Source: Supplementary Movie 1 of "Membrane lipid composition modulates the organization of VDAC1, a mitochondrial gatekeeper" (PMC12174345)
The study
The authors put purified mouse VDAC1, a channel protein of the outer mitochondrial membrane, into artificial membranes of controlled lipid composition and image how the proteins are arranged, using atomic force microscopy (AFM) alongside molecular dynamics simulations.

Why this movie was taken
It belongs to a series in which cholesterol is varied in membranes of two phospholipids, POPC and POPE. Here cholesterol is 2%. There are no cells and no fluorescent labels. The membrane lies on mica in buffer at 33 °C and is scanned by high-speed AFM. False colour reports surface height: the paper describes VDAC as lighter areas on a homogeneous darker brown lipid background, and single pores as holes about 4.5 nm wide. One scanned square, 200 nm x 200 nm (256 x 256 pixels), 969 ms per frame; 105 frames. No clock or scale bar is visible in the first and last frames. The square sits at different places on a plain dark red canvas with a white margin, probably because of XY drift correction; these borders are not sample.

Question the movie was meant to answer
How are VDAC1 proteins arranged in this membrane, and does the arrangement change over time?

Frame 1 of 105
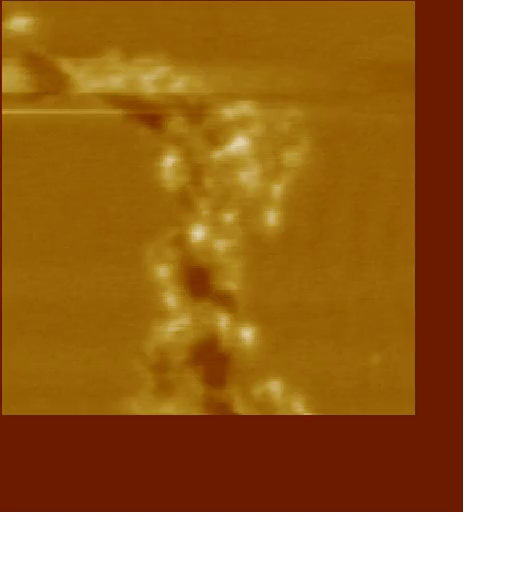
VDAC1 is a 19-stranded β-barrel whose water-filled pore passes ATP, ADP and small ions across the outer mitochondrial membrane. In mitochondria it crowds into assemblies, and the surrounding lipids are thought to influence how barrels pack, either touching directly or separated by a few lipids. This experiment reduces that system to purified mouse VDAC1, POPC, POPE and 2% cholesterol on mica, so any arrangement must come from protein, lipid and support alone, without cytosolic partners or metabolism. Repeated height scans about a second apart will test whether the proteins hold their neighbours or exchange them.

At the start, VDAC1 is already unevenly distributed. Protein-rich material protrudes as an irregular, branching band, about 20 nm across in its upper arm and 45–80 nm across in its main stem, while the bilayer on either side is smooth and nearly featureless. Lipids or single proteins diffusing faster than the scan could be blurred out there, so the smoothness does not prove protein is absent. The band is loose and uneven, with taller knobs that may be one or several proteins, and no regular lattice. Its deepest hollows, about 15–25 nm across, are too large for single 4.5 nm pores and lie below the lipid surface, so they are probably gaps or thinned bilayer. The streaked step near the top is a scan disturbance, so the band's shape there is unreliable.

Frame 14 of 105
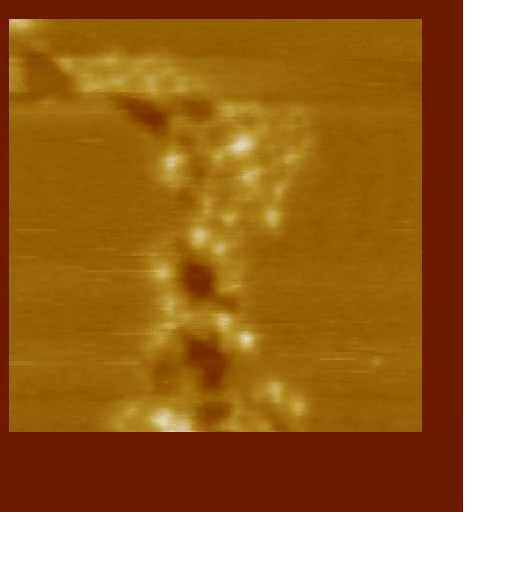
VDAC1 keeps its neighbours over these roughly 13 seconds. The main knobs return within about 3 nm of their earlier places relative to one another, even at the band's edge, whereas a protein diffusing freely in fluid bilayer would normally travel far beyond this field. The proteins are therefore held, probably by contacts between barrels, by crowding or by drag against the mica, which this movie cannot separate. A small, faint particle out in the lipid also stays put, so pinning by the support is plausible.

The hollows are less fixed than the knobs. The lower one enlarges by nearly a fifth: from about 8 s onward a patch at its upper left corner, until then at or above lipid height, sinks to the depth of the hollow. Lipid or low-lying protein has probably left that rim. The upper one keeps its size of roughly 14 × 20 nm; only its narrow side arm looks shallower, possibly from slight closure or a change in tip sharpness. The brief mid-interval blurring is lost resolution, since the same pattern returns. The tall cluster at the lower edge came into view as the field drifted. The upper arm also recurs scan after scan, so it is more reliable than I first suggested.

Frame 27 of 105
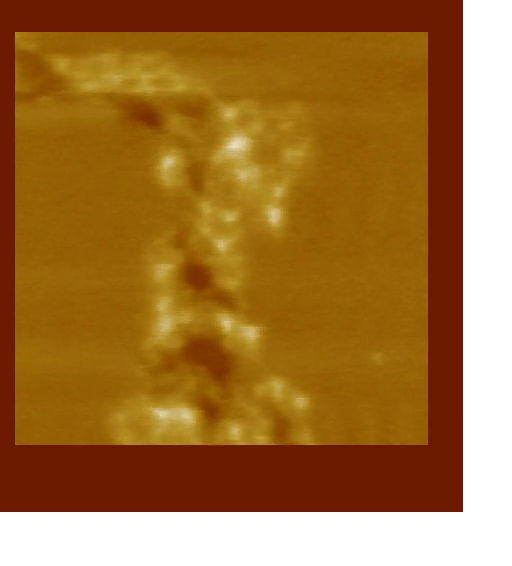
VDAC1 keeps its overall framework but now rearranges locally, mostly around the hollows. A knob bordering the upper hollow, present at the start, disappears about 4 to 7 s into the interval and does not return, while its neighbours stay in place. One protein or a small group has probably moved away or sunk lower, though removal by the tip is possible. The upper hollow follows: over the next 5 s or so it shrinks from about 14 × 20 nm to 11 × 15 nm.

While the knob is leaving, the lower hollow changes shape, as its separate side pocket joins the main cavity and the pocket's floor rises to near lipid height. Lipid or protein creeping in from the rim could explain this. A blunter tip also narrows holes, but would not by itself open that connection. The side arm's earlier shallowing was at least partly blur, since sharper scans showed it as a deep pocket again.

Those sharper scans, 2 to 5 s in, also reveal several small dips about 5–8 nm wide within the wide upper patch. AFM of VDAC1 in similar membranes gives single pores 5–7 nm across (PMC13652541), so some of these may be individual pores. The taller knobs there and the isolated particle barely move, so mobility seems confined to loosely packed rims.

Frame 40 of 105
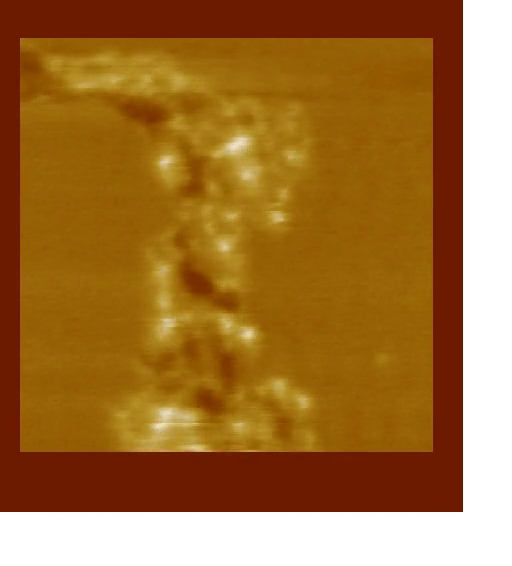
The assembly is now partly filling both of its large gaps while its protein framework holds. The upper hollow changes first: 3 to 4 s into the interval its right-hand half rises from full depth to about lipid height between two scans. What remains is a slanting slot about 10 nm wide that runs nearly continuously into the side arm. One to three seconds later the lower hollow, until then a single cavity over 20 nm wide, is divided by material rising to about lipid height. Separate pits roughly 8–14 nm across remain, and both patterns persist after the image sharpens again, so they are not just blur.

The bordering knobs barely move, which argues against the walls closing in. More likely lipid, perhaps with some low-lying VDAC1, entered from the rim or beneath it. That would relieve the exposed bilayer edge if the hollows are true gaps. However, strong scan streaking crossed the rim of each gap just as it filled, so the tip may have pushed material into both, and their near coincidence points the same way. The narrow gap beside the upper-left knob instead deepens into a trench by the end, so material is not simply accumulating everywhere.

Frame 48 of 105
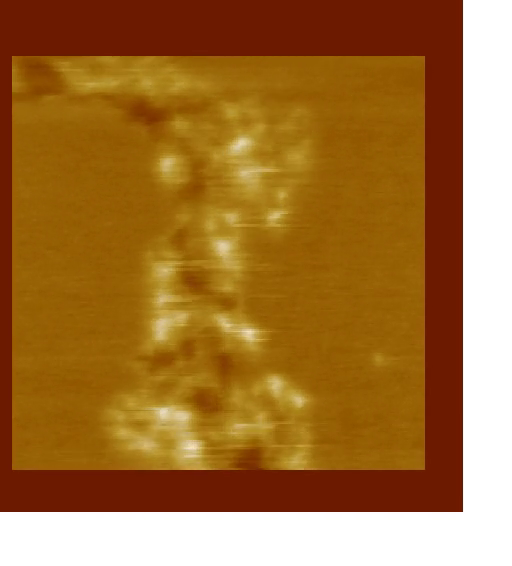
VDAC1 holds its framework for another 8 seconds or so, and the material that divided the lower hollow stays in place. The knobs around it and the isolated particle in the lipid remain within about 2 to 3 nm of their earlier positions. The infill was therefore not a transient smear; it probably reflects lipid, perhaps with low-lying protein, settled between anchored barrels, although the tip could still have delivered it.

The infill itself looks softer than the framework. Two of its left-hand pits join into a trench about halfway through, then become more distinct again, while the right-hand pit becomes somewhat shallower. Loosely packed molecules shifting a few nanometres could do this, but scan noise could produce part of it.

The upper hollow's apparent filling at the end is not yet evidence of closure: it was still deep a second earlier, and the tip is now streaking across the knobs. The deep hollow at the lower edge was revealed by field drift, so it need not be newly formed.

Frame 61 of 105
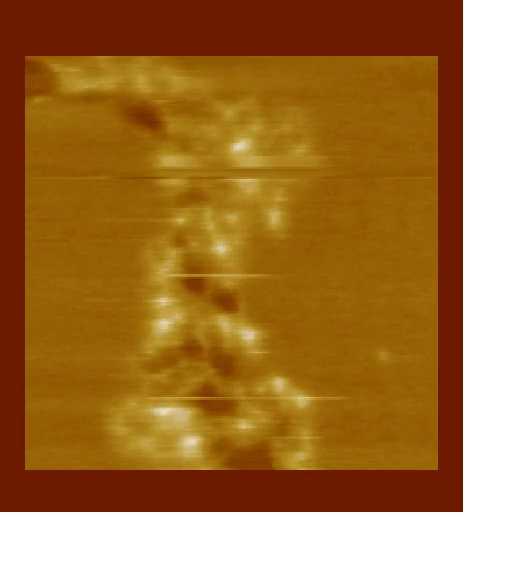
VDAC1 still holds its framework through about 13 more seconds, but the loose material inside it gives way again in places. The lowest pit of the divided cavity widens from about 15 to 20 nm, mostly within the first three seconds, and stays wide, while the taller knobs around it barely move. Low-lying lipid or protein has probably left that rim, although tip contact could have displaced it. The infill is therefore not a one-way repair of the gap. Its two left-hand pits join, separate and join again, consistent with a soft filling shifting by a few nanometres, though changing scan sharpness contributes.

The framework also gains material. On the outer left edge of the stem, just below the upper-left knob, a spot that began the movie near lipid height and has been rising slowly now reaches the height of the lower protein around it. VDAC1 has probably accumulated or settled there, although the height alone cannot identify it.

The upper hollow reappears deep within two seconds, so its apparent filling was indeed a scan effect; it and its side arm remain separated by a low ridge. The hollow at the lower edge also seems to broaden, but it is cut off by the scan boundary. The isolated knob beside the upper patch was intact one second before the final scan disturbance crossed it, so its smearing is not evidence that protein left.

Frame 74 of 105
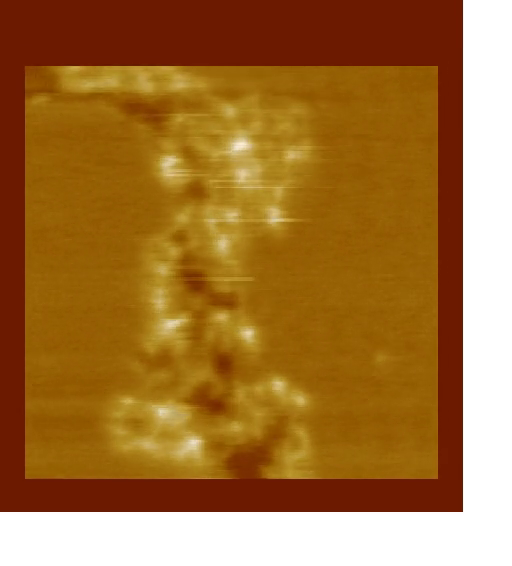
VDAC1 keeps its framework for another 13 seconds, while the low material between the barrels fills one gap and opens another. The inner half of the left-hand trench rises to about lipid height within the first two seconds. It is still filled at the end, after sharp detail has returned, leaving only a shallow outer pit. Lipid or low-lying protein probably settled there, but the scan streaked across this spot as it filled, so the tip may have helped.

The hollow at the lower edge does the opposite. After roughly 4 to 9 s it extends an arm about 15 nm long between the bordering knobs, which barely move. The arm reaches a shallow pit that already lay between those knobs, so the change is the loss of the low bridge separating pit from hollow. Because the arm lies well inside the scan, this is real remodelling, not just field drift; loosely held molecules probably left or sank. The upper hollow and its side arm again become nearly continuous, so the ridge between them is soft too.

The isolated knob beside the upper patch returns intact, confirming that its smearing was a scan effect. The small dip now clearer inside the lower-left cluster may simply reflect sharper imaging.

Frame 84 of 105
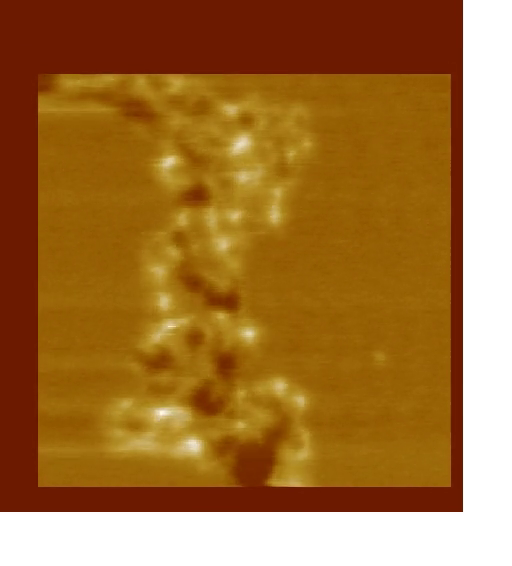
VDAC1 still holds its framework for another 10 seconds, and the low material between barrels keeps redistributing. In the upper hollow, the depth shifts: the main cavity rises to about lipid height within two seconds and stays mostly so, partly reopening at the end, while its side arm becomes the deeper part. Scan streaking fades over the same period and other pits sharpen, so the filling is unlikely to be blur. Lipid or low-lying VDAC1 probably moved within the gap, although a strong streak crossed the hollow's rim in the scan just before it filled, so the tip may have helped.

The smaller gap beside the upper-left knob widens from about 10 to 14 nm, mainly after the first three seconds, without displacing that knob. In the divided cavity, the left-hand outer pit deepens and a distinct pit about 8 nm across appears on its inner side, so the filling I described there was incomplete or reversible, though sharper imaging contributes.

Sharper imaging also brings back the small dips in the upper patch. They are about 5–7 nm wide and sit in the same places as the dips resolved about a minute earlier, so they are lasting structures. Single VDAC1 pores measure 5–7 nm across by AFM in similar membranes (PMC13652541), which makes these plausible single pores held in fixed positions, though small gaps between barrels could look the same. The arm of the lower-edge hollow persists, supporting real remodelling there.

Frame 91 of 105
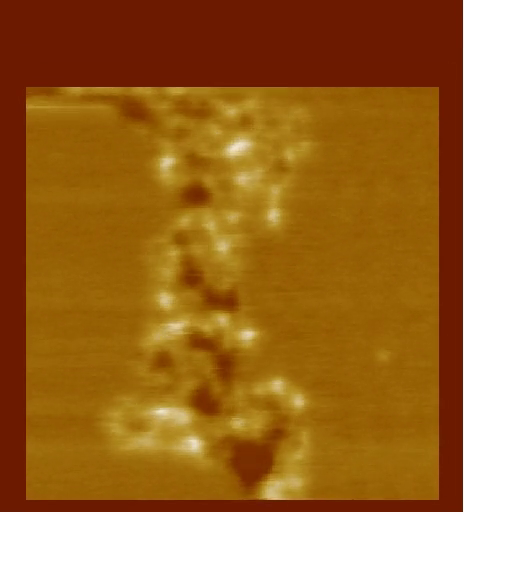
VDAC1 keeps its framework for another 7 seconds or so, while the gaps open further and the soft filling of the divided cavity shifts again. The upper hollow finishes reopening: within about 4 s its main cavity is deep again and runs into the side arm as one slanting gap nearly 40 nm long, so the material that had filled it was not fixed in place.

In the divided cavity, about 3 to 5 s into the interval, the inner pit lengthens from roughly 8 to 14 nm toward its right-hand neighbour, so the two nearly join, while the left-hand outer pit narrows by about a third. Both changes persist to the end, and the bordering knobs barely move. One pit growing as the other shrinks suggests that lipid or low-lying VDAC1 was redistributed between them rather than lost, although height images cannot trace individual molecules.

Drift now exposes the bottom of the lower-edge hollow, which tapers between bordering protein knobs and is about 25 nm long within the scan. Its arm persists but varies in depth between scans, so its narrower neck is not clear evidence of closure. The knob left of the upper hollow looks lower, but this follows renewed streaking and may be lost resolution.

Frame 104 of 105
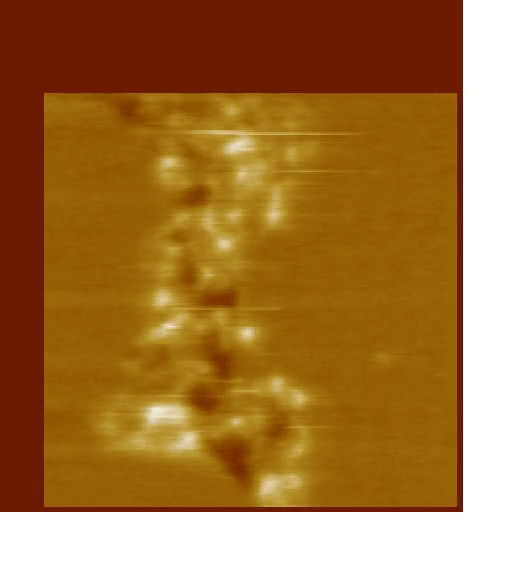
VDAC1 keeps its framework to the end, about 100 s in all, but the gaps between barrels undergo one of their larger rearrangements, and it affects all three. The upper hollow goes first: within two seconds its right-hand side rises from lipid height to that of low protein, its floor becomes shallower, and it is cut off from the side arm as a pocket only about 10 nm wide. It stays so to the end.

About 4 to 6 s in, the right side of the lower-edge hollow rises to lipid height or above. It leaves a narrower slanting trench and cuts off the former arm as a separate pit roughly 12 nm across, so the bridge that had opened there about 30 s earlier has closed again. The inner pit of the divided cavity also largely fills, while its right-hand and lowest pits join, then partly separate. Lipid or low-lying VDAC1 probably moved into these gaps, but strong scan streaks crossed or bordered them as they filled, so the tip may have helped.

The upper knob of the lower-left cluster becomes broader and taller from about 2 s onward and stays so, possibly through local protein rearrangement. Most other knobs remain within about 3 nm, supporting a held protein scaffold with mobile, softer filling, whether held by contacts, crowding or mica.

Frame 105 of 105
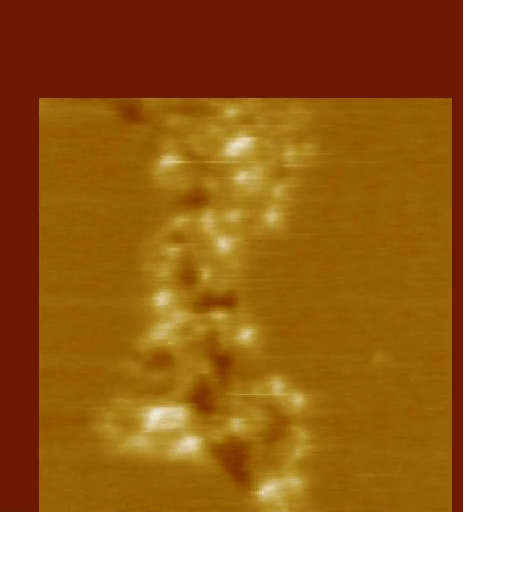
VDAC1 keeps its arrangement in this last scan, about one second later, with no clear new rearrangement. The main knobs keep their relative positions within about 2 to 3 nm. The narrowed trench and its cut-off pit near the lower edge both persist, as does the broadened upper knob of the lower-left cluster. At about 20 nm long, that knob is too wide for a single barrel, so it probably contains several proteins, although the tip broadens it.

The left-hand outer pit of the divided cavity looks deeper and rounder, while the lowest pit looks slightly narrower. Scan streaking has eased here and one scan cannot show persistence, so I would not call either a molecular event.

Overall, this membrane holds an irregular, slowly changing VDAC1 assembly with softer material shifting in its gaps. The movie alone cannot assign that stability to cholesterol, since it includes no comparison membrane.

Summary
VDAC1 is a β-barrel channel that crowds in the outer mitochondrial membrane, where its packing depends on protein contacts and on the lipids between barrels. In this reduced membrane it forms an irregular, branching assembly beside smooth bilayer. From 0 to 101 s most of the tall knobs keep their relative positions within about 3 nm, so the proteins are held by contacts, crowding or mica.

The low material between them is softer. A knob beside the upper hollow vanishes at about 17–19 s and does not return, while a spot on the stem's outer left edge slowly rises from lipid to protein height, mainly by 60 s. The upper hollow half fills at about 28–29 s and the large lower cavity is divided at about 30–32 s. One pit of that cavity widens again at 46–48 s. The lower-edge hollow merges with a neighbouring pit at about 62–67 s. The upper hollow fills at about 73 s and reopens from 80 s. At 88–93 s the upper hollow narrows again, and the lower-edge hollow partly fills and is cut off from the pit. Lipid or low-lying VDAC1 probably moves through these gaps, but most fillings coincided with scan streaks, so the tip may have helped.

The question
The movie answers this partly. VDAC1 lies in one connected, loosely packed, uneven assembly with deep gaps, not evenly dispersed and without a visible lattice. Its overall arrangement is stable: the same knobs recur in frames 1, 40, 61, 91 and 105. Its gaps change within seconds, as frames 29 and 34 show for the upper hollow and divided cavity, and frames 91 and 105 for the lower-edge hollow. In the sharpest scans, dips about 5–8 nm wide appear in the upper patch and recur at the same sites in frames 18 and 84. They match the 5–7 nm width reported for single VDAC1 pores by AFM (PMC13652541), so they may be individual pores that kept their places for over a minute. They are too few and faint to count barrels per knob, or to see their contacts and any lipid between them. Fast-diffusing VDAC1 in the smooth bilayer could be missed. Without other compositions, no effect of cholesterol can be inferred.

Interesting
The deep hollows occur within or beside the VDAC1 assembly, not in the open bilayer. Loose packing may create gaps, or protein may stabilise thinned membrane. I am confident of the association but not the cause. In similar membranes, drug-induced bilayer defects were 10–20 nm wide and 3–4 nm deep, against 0.8–2.5 nm for VDAC1 pores (PMC13652541). Calibrated depth profiles at low force would therefore show whether these hollows are such defects.

Gaps fill and open while the knobs around them stay put, sometimes singly and twice in near-simultaneous groups, at 28–32 s and 88–93 s. This suggests a held scaffold with a mobile filling, and I am moderately confident. The grouped events look most like tip effects. Changing the scan force and speed would expose these; tracking labelled lipid and VDAC1 on mica and in suspended membranes would identify what moves and whether mica holds the scaffold. Membrane proteins can stay mobile on mica-supported bilayers (PMC13652541), so mica alone need not explain the stillness.

Knobs differ in height and width; one disappears, and the upper knob of the lower-left cluster broadens after 87 s. They could be oligomers, barrels of opposite orientation or misfolded protein. I am sure of the variation but unsure of its meaning. Higher-resolution scans with a tag on one face would help.

